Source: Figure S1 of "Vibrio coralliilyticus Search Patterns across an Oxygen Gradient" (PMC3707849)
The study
The authors film swimming cells of the coral pathogen V. coralliilyticus (type strain LMG20984, a single polar flagellum) in a thin glass chamber, trace their paths frame by frame, and compare swimming behaviour at different oxygen levels.

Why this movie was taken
It is a sample recording showing how cells were tracked and their paths classified; only cells visible for at least 5 frames were used. Dark-field video microscopy, 200×, normally focused at mid-depth in a 0.17 mm deep chamber; no fluorescent marker. Single panel. Open coloured circles mark the tracked cells (yellow, red, orange, white, blue); the line of the same colour is that cell's traced path, overlaid in full from the start. White X marks are turning events annotated by the authors. Other bright spots and rings are not identified. The methods state 10 s recordings at 2.4 frames per second, but the timing of this file and its chamber region (oxygen level) are not stated. Scale bar 20 µm.

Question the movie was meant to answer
What path does each tracked cell follow, and how and where does it change direction?

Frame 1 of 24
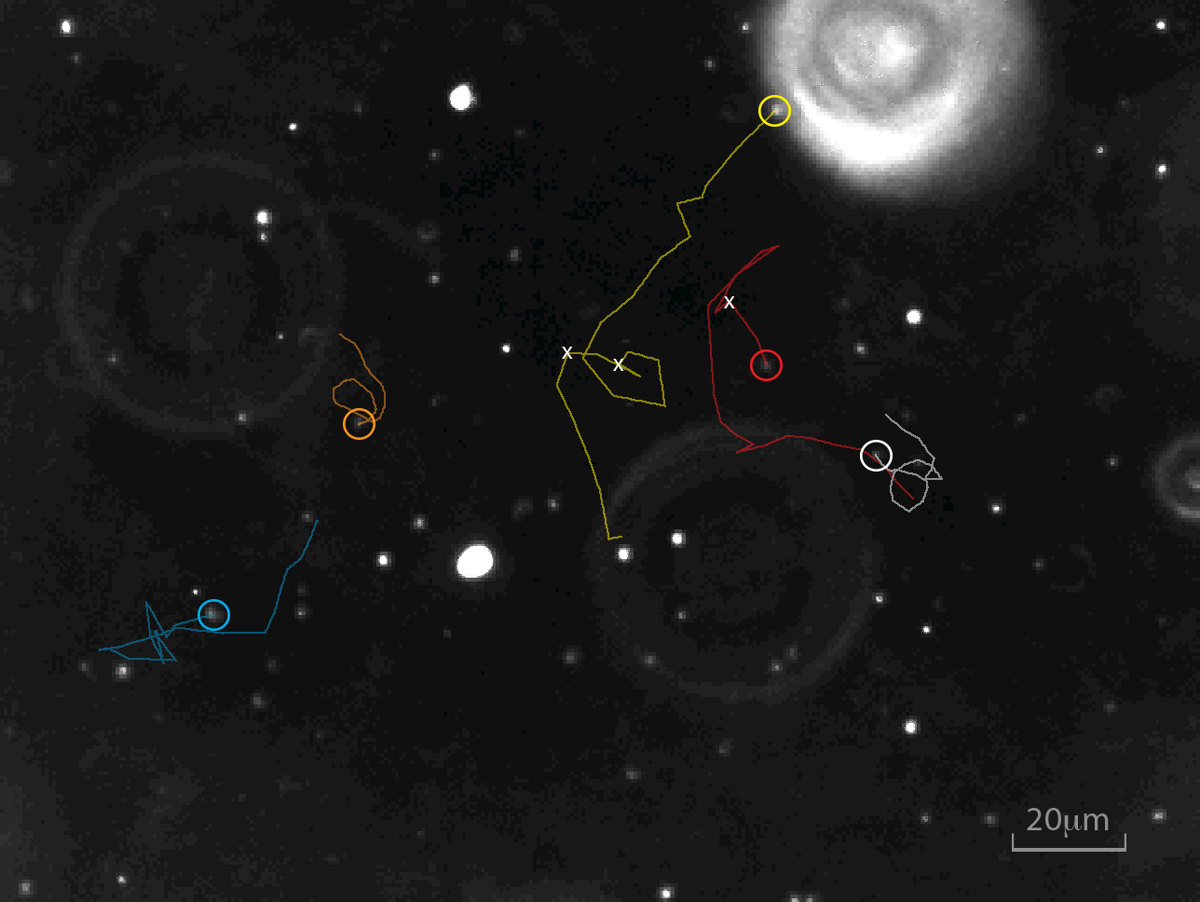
Each *V. coralliilyticus* cell swims by rotating one polar flagellum, whose helical filament pushes or pulls the body depending on which way the motor turns. At this scale viscosity stops a cell almost instantly when thrust ceases, so changes of heading come from the motor, flagellum bending, Brownian rotation or nearby surfaces. In the related *V. alginolyticus*, a switch to backward swimming retraces the path, and the next switch to forward swimming buckles the flagellar hook, flicking the cell onto a new heading. Chemotaxis biases when motors switch. The study asks how such search behaviour varies with oxygen, though this clip's oxygen level is not given.

Five tracked cells are at the start of their paths, appearing as faint points of scattered light, with flagella unresolved. One frame cannot show swimming, but the pre-drawn traces show what is coming. The cell beside the large out-of-focus object will travel tens of micrometres, with kinks and a loop. Its central neighbour's trace doubles back sharply, as a reversal would. Two other cells loop within roughly 10–20 µm, and the remaining one zigzags before a longer excursion. The paths thus mix abrupt turns with gradual curving, projected from three dimensions, so apparent angles and speeds may be distorted.

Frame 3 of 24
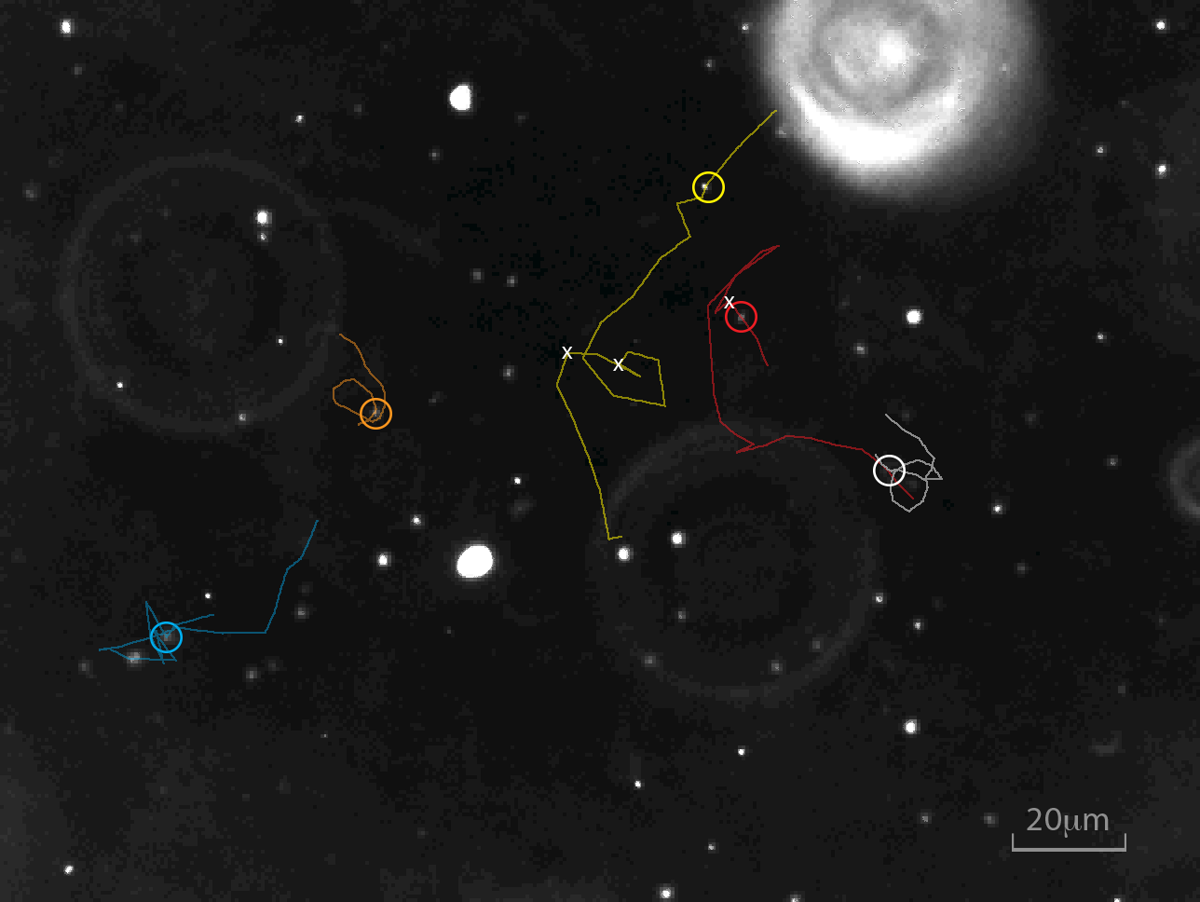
The three faster cells are swimming under their own power: tracked neighbours head in different directions while many nearby spots stay put, so bulk flow cannot be carrying them. The cell leaving the large out-of-focus object holds a nearly straight run, covering about 9 µm in each of two steps, as expected from a motor turning steadily in one direction. If the stated 2.4 frames per second applies, that is roughly 21 µm/s. It is hard to see midway, then becomes a compact point, probably because it swims through depth into focus.

The central cell advances about 10 µm toward its marked turn, curving gently without reversing. The zigzagging cell travels about 7 µm, then only 3 µm as its heading shifts. A brief pause, a switch between frames or a tilt in depth could each explain this. The two looping cells progress only 3–4 µm, so weaker thrust, largely vertical swimming or slow local drift is possible. The looper nearest the central cell is already spreading into a diffuse haze, so it is leaving focus. No clear reversal has occurred yet.

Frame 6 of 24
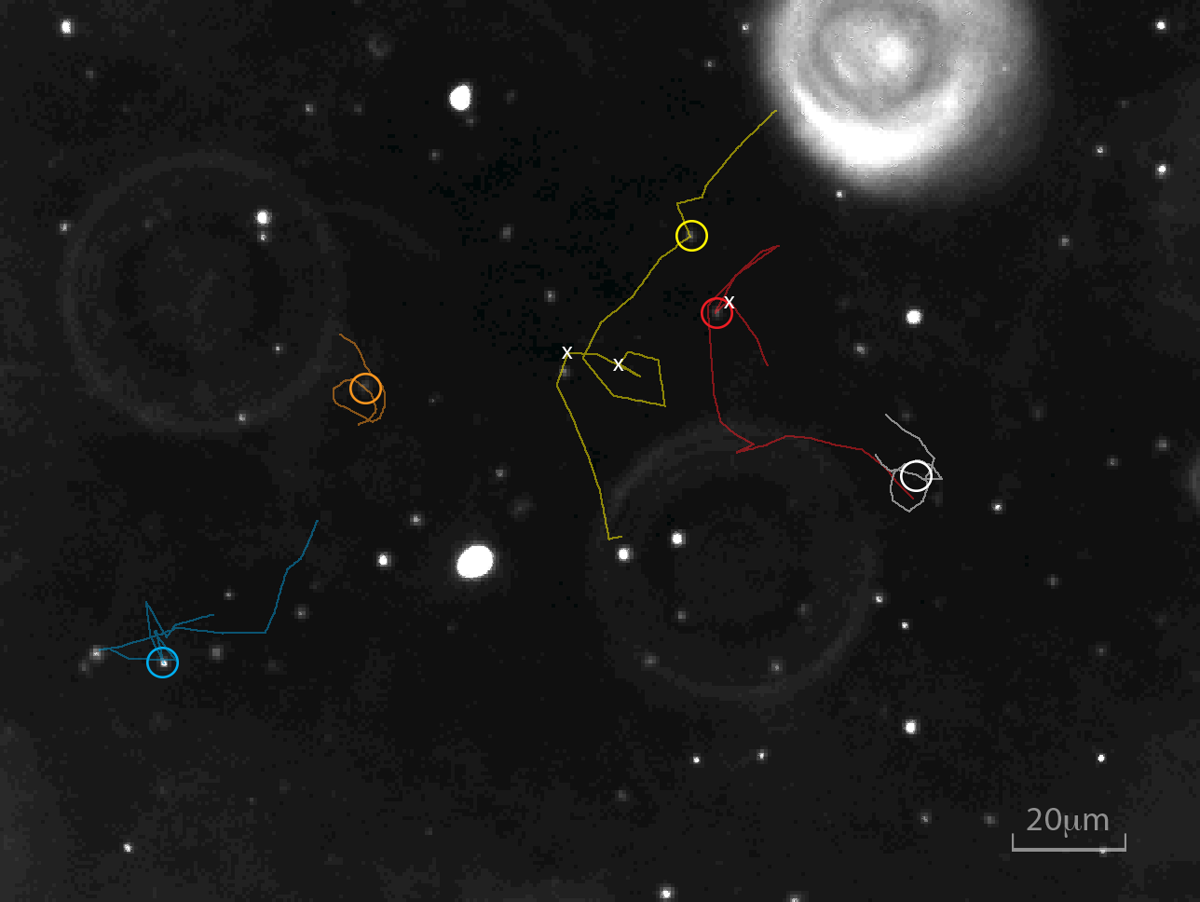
The tracked cells are now reorienting in distinct ways, and the zigzagging cell gives the first convincing near-reversal. It bends by just over 100° at the end of its short step and swims about 7 µm, then turns by nearly 160° and covers 6 and 5 µm on the way back, with little loss of pace. Because it returns close to its outgoing line, its motor probably switched rotation rather than the body swinging around.

The cell from the large object has ended its straight run: one step shrinks to about 2 µm, then it turns about 60° to one side and about 100° back to the other, at 5–6 µm per step against 9 µm before. The central cell turns about 90° at its marked turn and slows from about 3 µm to 1–2 µm per step. Both cells' turns resemble flicks, but the flagellum is unresolved, and a brief backward run between frames could explain the short steps, as could swimming in depth.

The isolated looping cell still creeps along, 0.3–3 µm per step, curving to one side without an abrupt reversal. The looper nearest the central cell fades to almost nothing inside its circle, while a separate faint cell drifts past 5–6 µm away. That looper has probably swum or sunk out of focus, so its marked steps of 1–2.5 µm may no longer follow a visible cell.

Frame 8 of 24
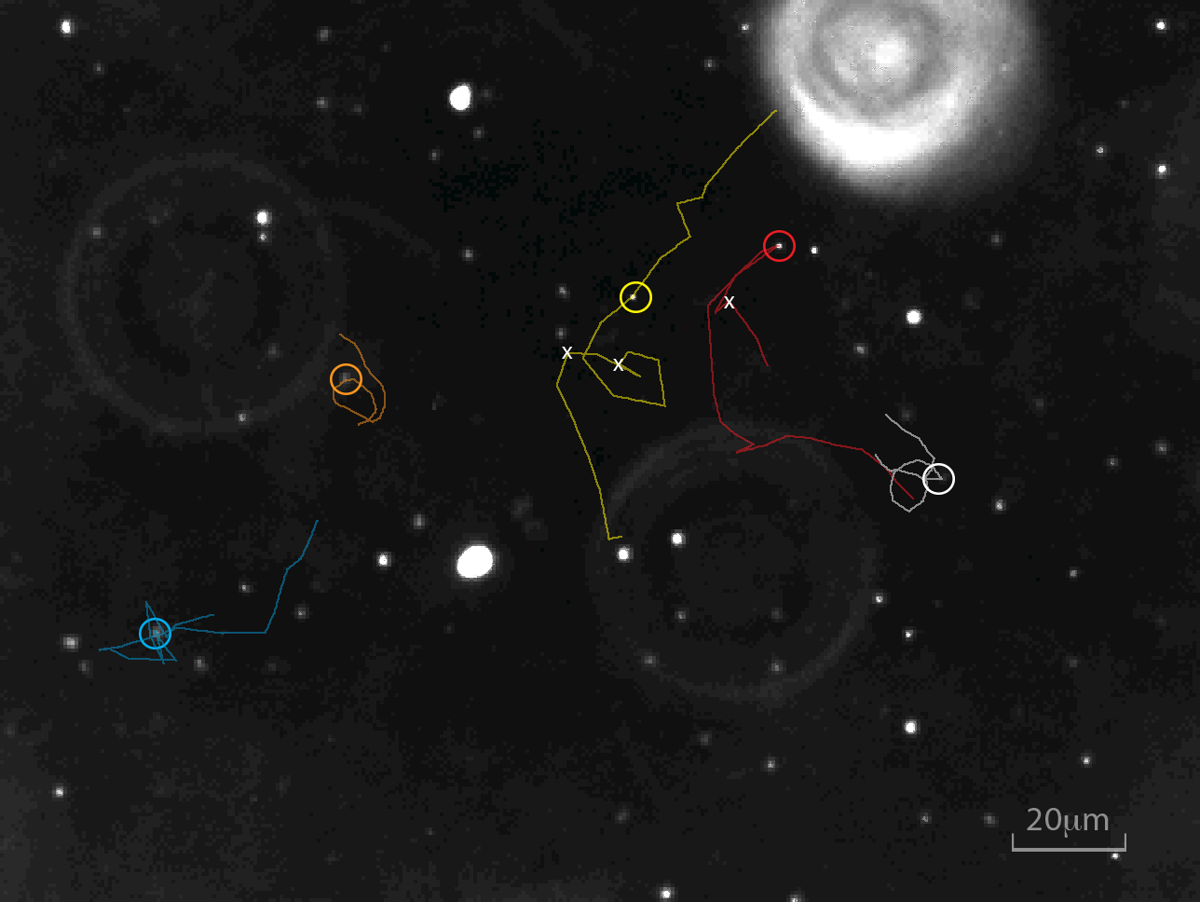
The central cell has reversed and is swimming at full pace again, so its slow phase at the marked turn was a reorientation rather than loss of propulsion. After creeping 1–2 µm per step, it turns by roughly 150–160° and covers about 7 and then 9 µm. This strengthens the earlier idea that its motor switched direction around the slow steps; the 90° turn alone did not set its new heading. It also sharpens to a compact point, so it is probably rising or sinking into focus.

The zigzagging cell reverses a second time, backtracking about 5 µm close to its previous line, which again fits a motor switch. It then moves only about 0.5 µm and looks diffuse, so it may have paused, switched between frames or swum mainly in depth.

The cell from the large object turns by about 75°, then resumes a run of 7–8 µm per step. The isolated looping cell continues at 1.5–2.5 µm per step, without a clear reversal. The other looper's circle is empty at first, then encloses the faint cell that had been passing about 5 µm outside it. This path therefore probably joins two cells, so the corner it makes here is not good evidence of a turn.

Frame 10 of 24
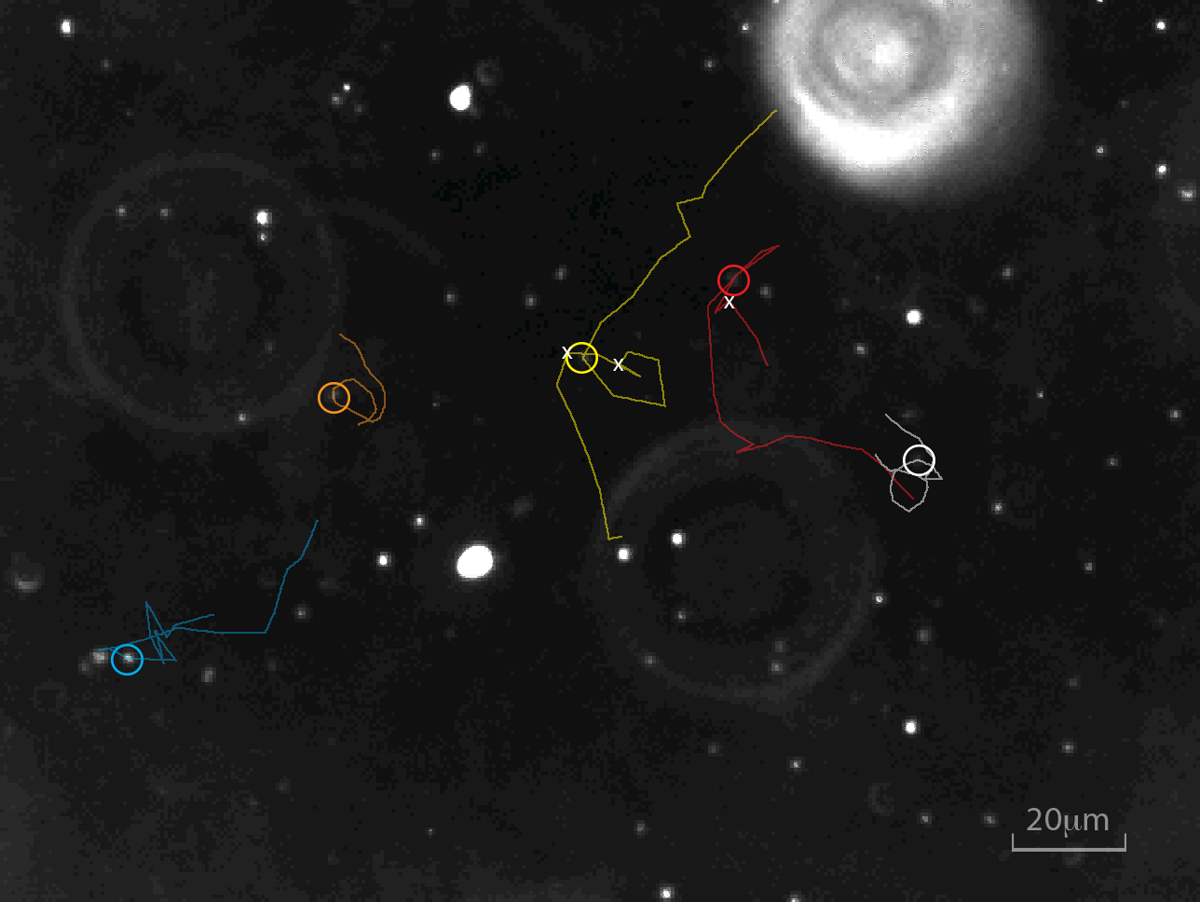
The central cell has switched direction again and is retracing its run in projection, the clearest sign so far of forward and backward swimming on one polar flagellum. It turns by nearly 170° and covers about 4, then 7 µm close to its outgoing line. The short first step fits a reversal partway between frames, when outward and return travel partly cancel. Yet where it was a compact point on the way out, it is now a dim blur within about 1 µm of the same projected place. It is therefore at a different depth, so the return probably departs from its outward line in the third dimension, and the true turn was less than a perfect reversal.

The zigzagging cell regains speed, moving about 6 µm, then turning roughly 130° and covering 9 µm. Its earlier near-standstill was therefore brief. This wider turn returns it along a new line, so a flick or a reversal combined with reorientation is possible.

The cell from the large object keeps running at 7–8 µm per step, bending about 30° as it defocuses. The two circles marking loopers move 1.5–3 µm per step. The isolated looper bends some 40° per step, always to the same side, and the faint cell now inside the other circle also curves to that side.

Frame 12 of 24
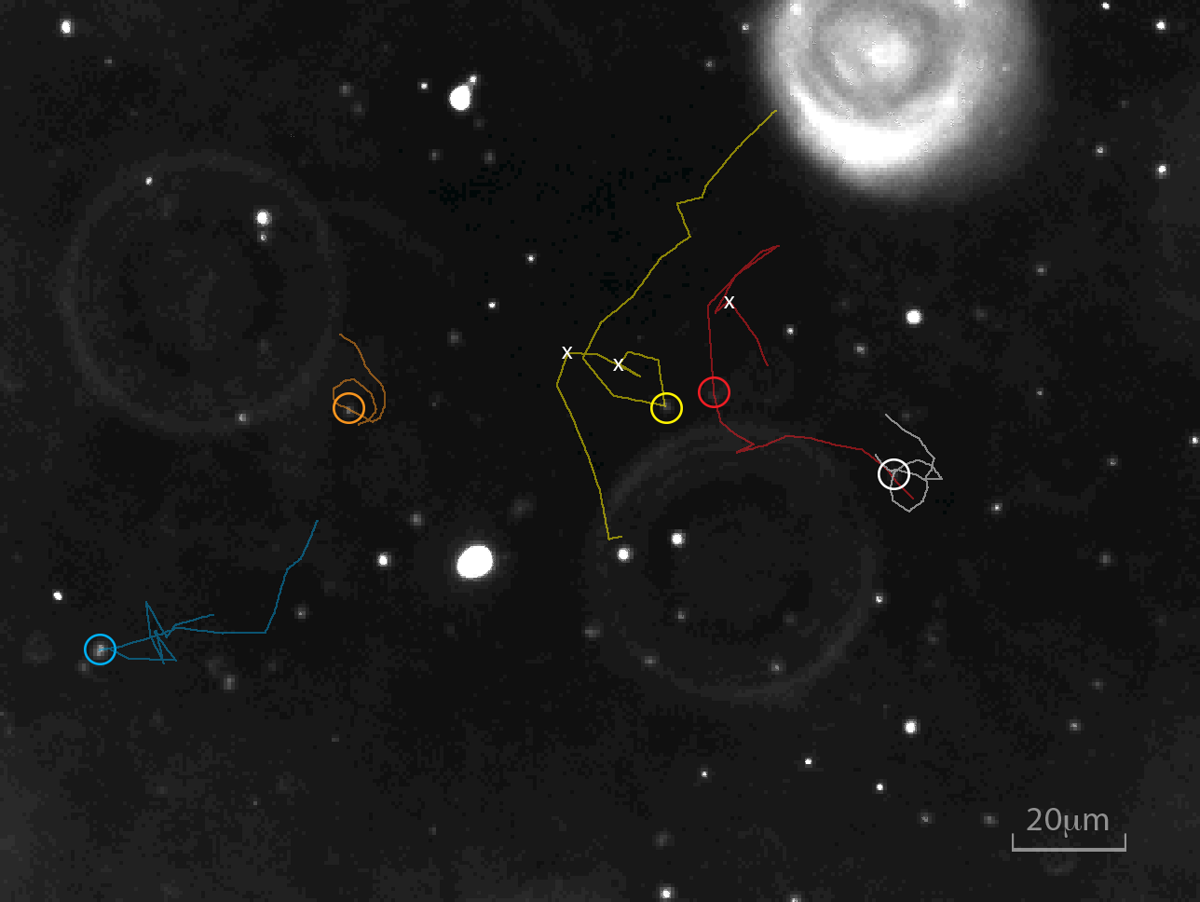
The cell from the large object is now steering steadily to one side. It turns about 65°, then bends another 35° the same way without losing pace, at 9–10 µm per step, and stays visible throughout. That looks more like curved swimming than backtracking.

The central cell's backtrack can be followed only until it sinks out of focus: after about 6 µm more, almost nothing remains at its marked position. Its track then leaps about 15 µm, but this is probably not a burst of speed. An out-of-focus cell was already present as a faint ring some 10 µm ahead, while the tracked cell was fading, and moving that ring cell by an ordinary 5 µm step accounts for the new position. The marked path therefore probably passes from one cell to another, and neither a flick nor a fast run should be read from the leap.

The zigzagging cell holds its general heading but slows to 4, then 2 µm, as it did around earlier direction changes. It meanwhile closes on a brighter, untracked cell until only one spot can be seen where there were two. They may overlap, or one may have left focus, so which cell continues is uncertain. The isolated looper continues at 1–2 µm per step, and the faint cell in the other looper's circle at about 2.5 µm.

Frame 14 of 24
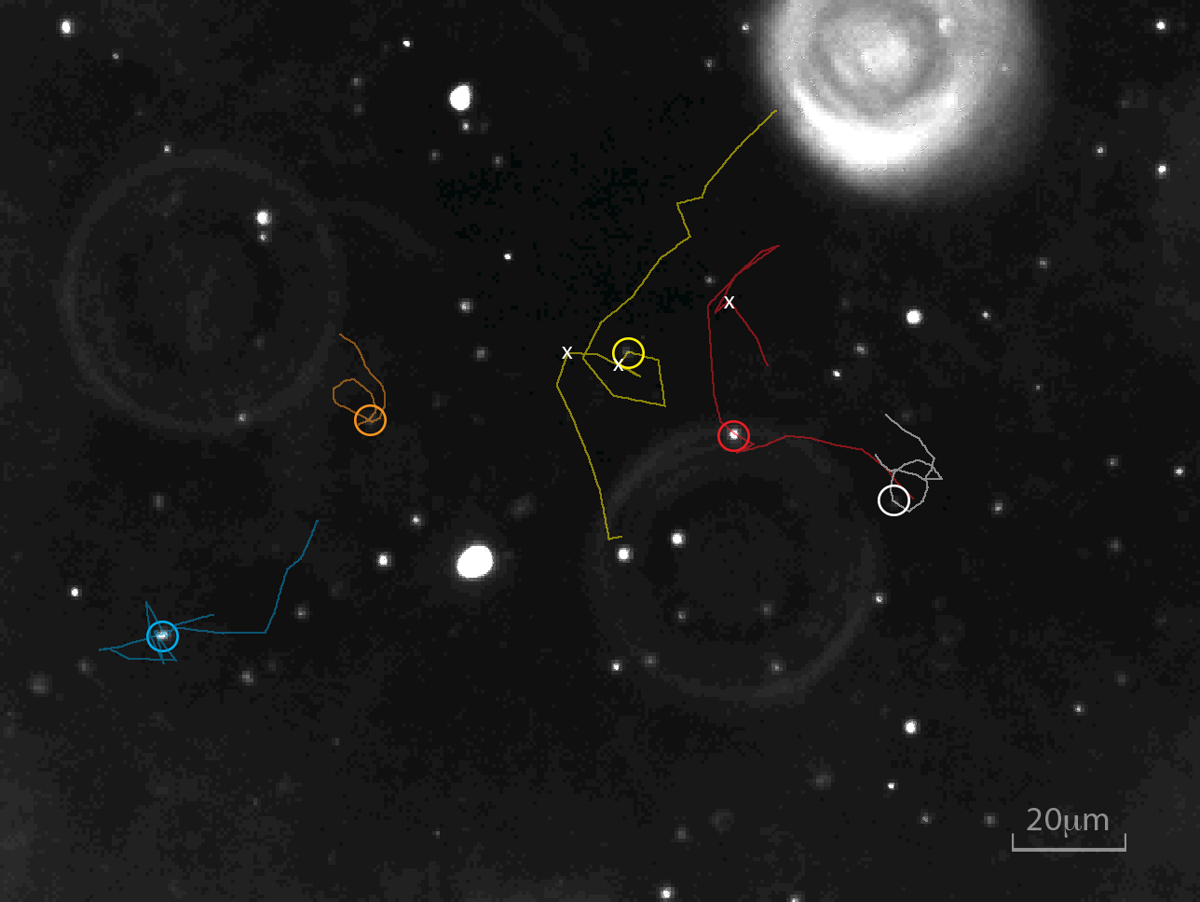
The cell from the large object keeps curving to the same side, turning about 110°, then another 65°, at 8 and 5–6 µm per step. All four recent turns bend the same way, nearly closing a loop. Simple backtracking cannot produce that; repeated flicks, flagellar torque near a surface or a helical path seen in projection could.

The zigzagging track also turns back, covering about 3, then 8 µm away from the meeting point, but this is not a secure reversal. Still only one spot is seen where two cells had met, and it is about as bright as the untracked cell was. Either the tracked cell switched its motor and came into focus, or it vanished from focus and the neighbour swam away under its label. The second reading needs no turn, because the neighbour could simply have kept going the same way.

The cell now followed on the central track covers about 5.5, then 3.5 µm on a gently curving line. It condenses from a diffuse blur to a bright spot, so it is swimming into the focal plane, and some of its lost projected speed may be vertical travel. The isolated looper moves about 2–2.5 µm per step and the faint cell in the other circle 2.3–2.4 µm, neither reversing.

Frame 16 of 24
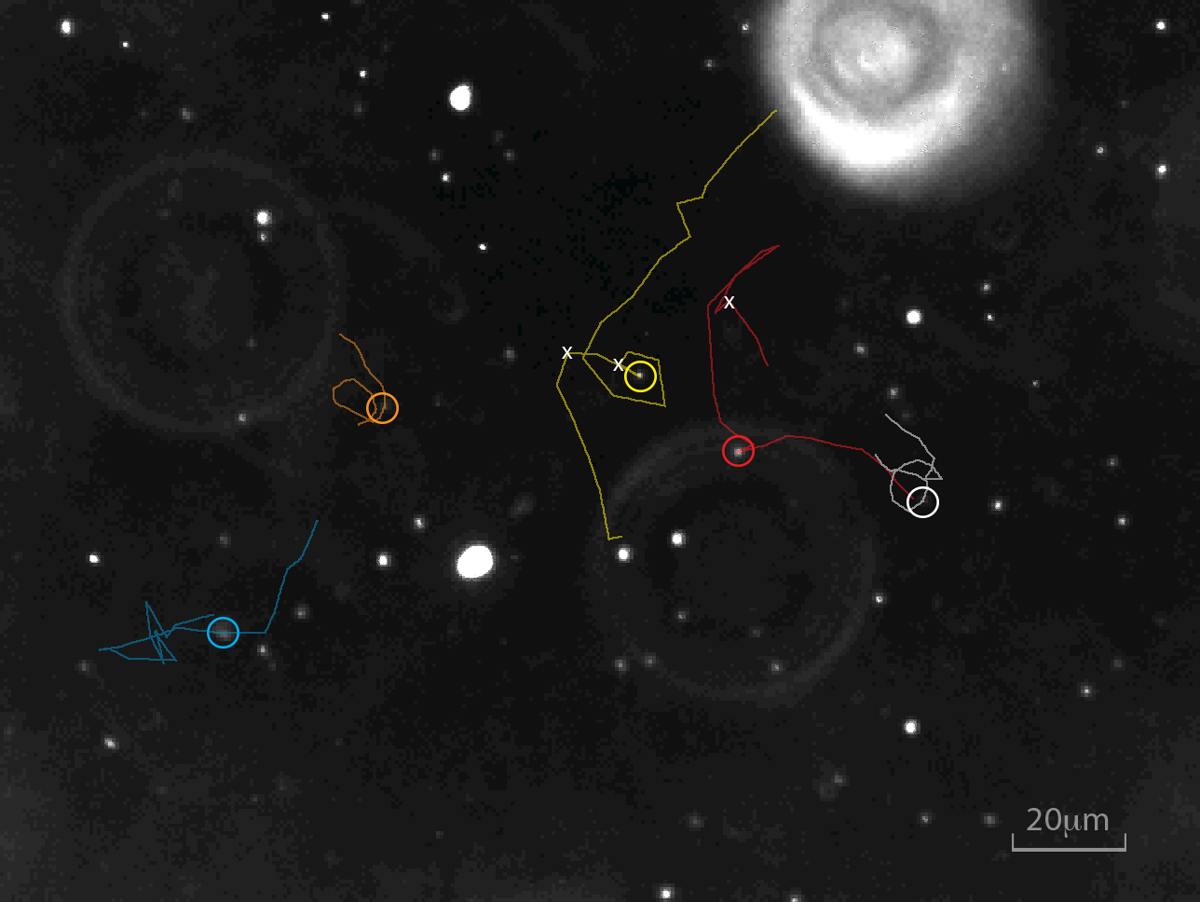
The cell from the large object completes its loop with two more turns to the same side, about 65° and 95°, at 2–4.5 µm per step. Six successive turns now sum to more than a full circle. Independent flicks should vary in side, so a steady bias, such as flagellar torque near a surface or helical swimming, looks more likely. The authors mark the sharper turn, and the cell comes into focus after it, so part of its motion is probably vertical. The isolated looper and the faint cell in the other looper's circle, both at about 1.5–3 µm per step, are also bending to that same side, which favours a shared handedness over chance. In another single-flagellum swimmer, *Pseudomonas aeruginosa*, hydrodynamic interaction with a solid surface makes paths more circular and slower (PMC5155295), although the distance to the glass is unknown here.

The cell on the central track moves about 4 µm, then turns roughly 130° and covers 3 µm. This fits a motor switch combined with reorientation, since it does not retrace its incoming line.

The cell on the zigzagging track slows to 3 µm, then covers 8 µm after bending only about 30°. Slowing therefore need not precede reversal. *V. cholerae* also slows briefly while holding its heading (PMC8478464); paired switches or depth motion could look the same.

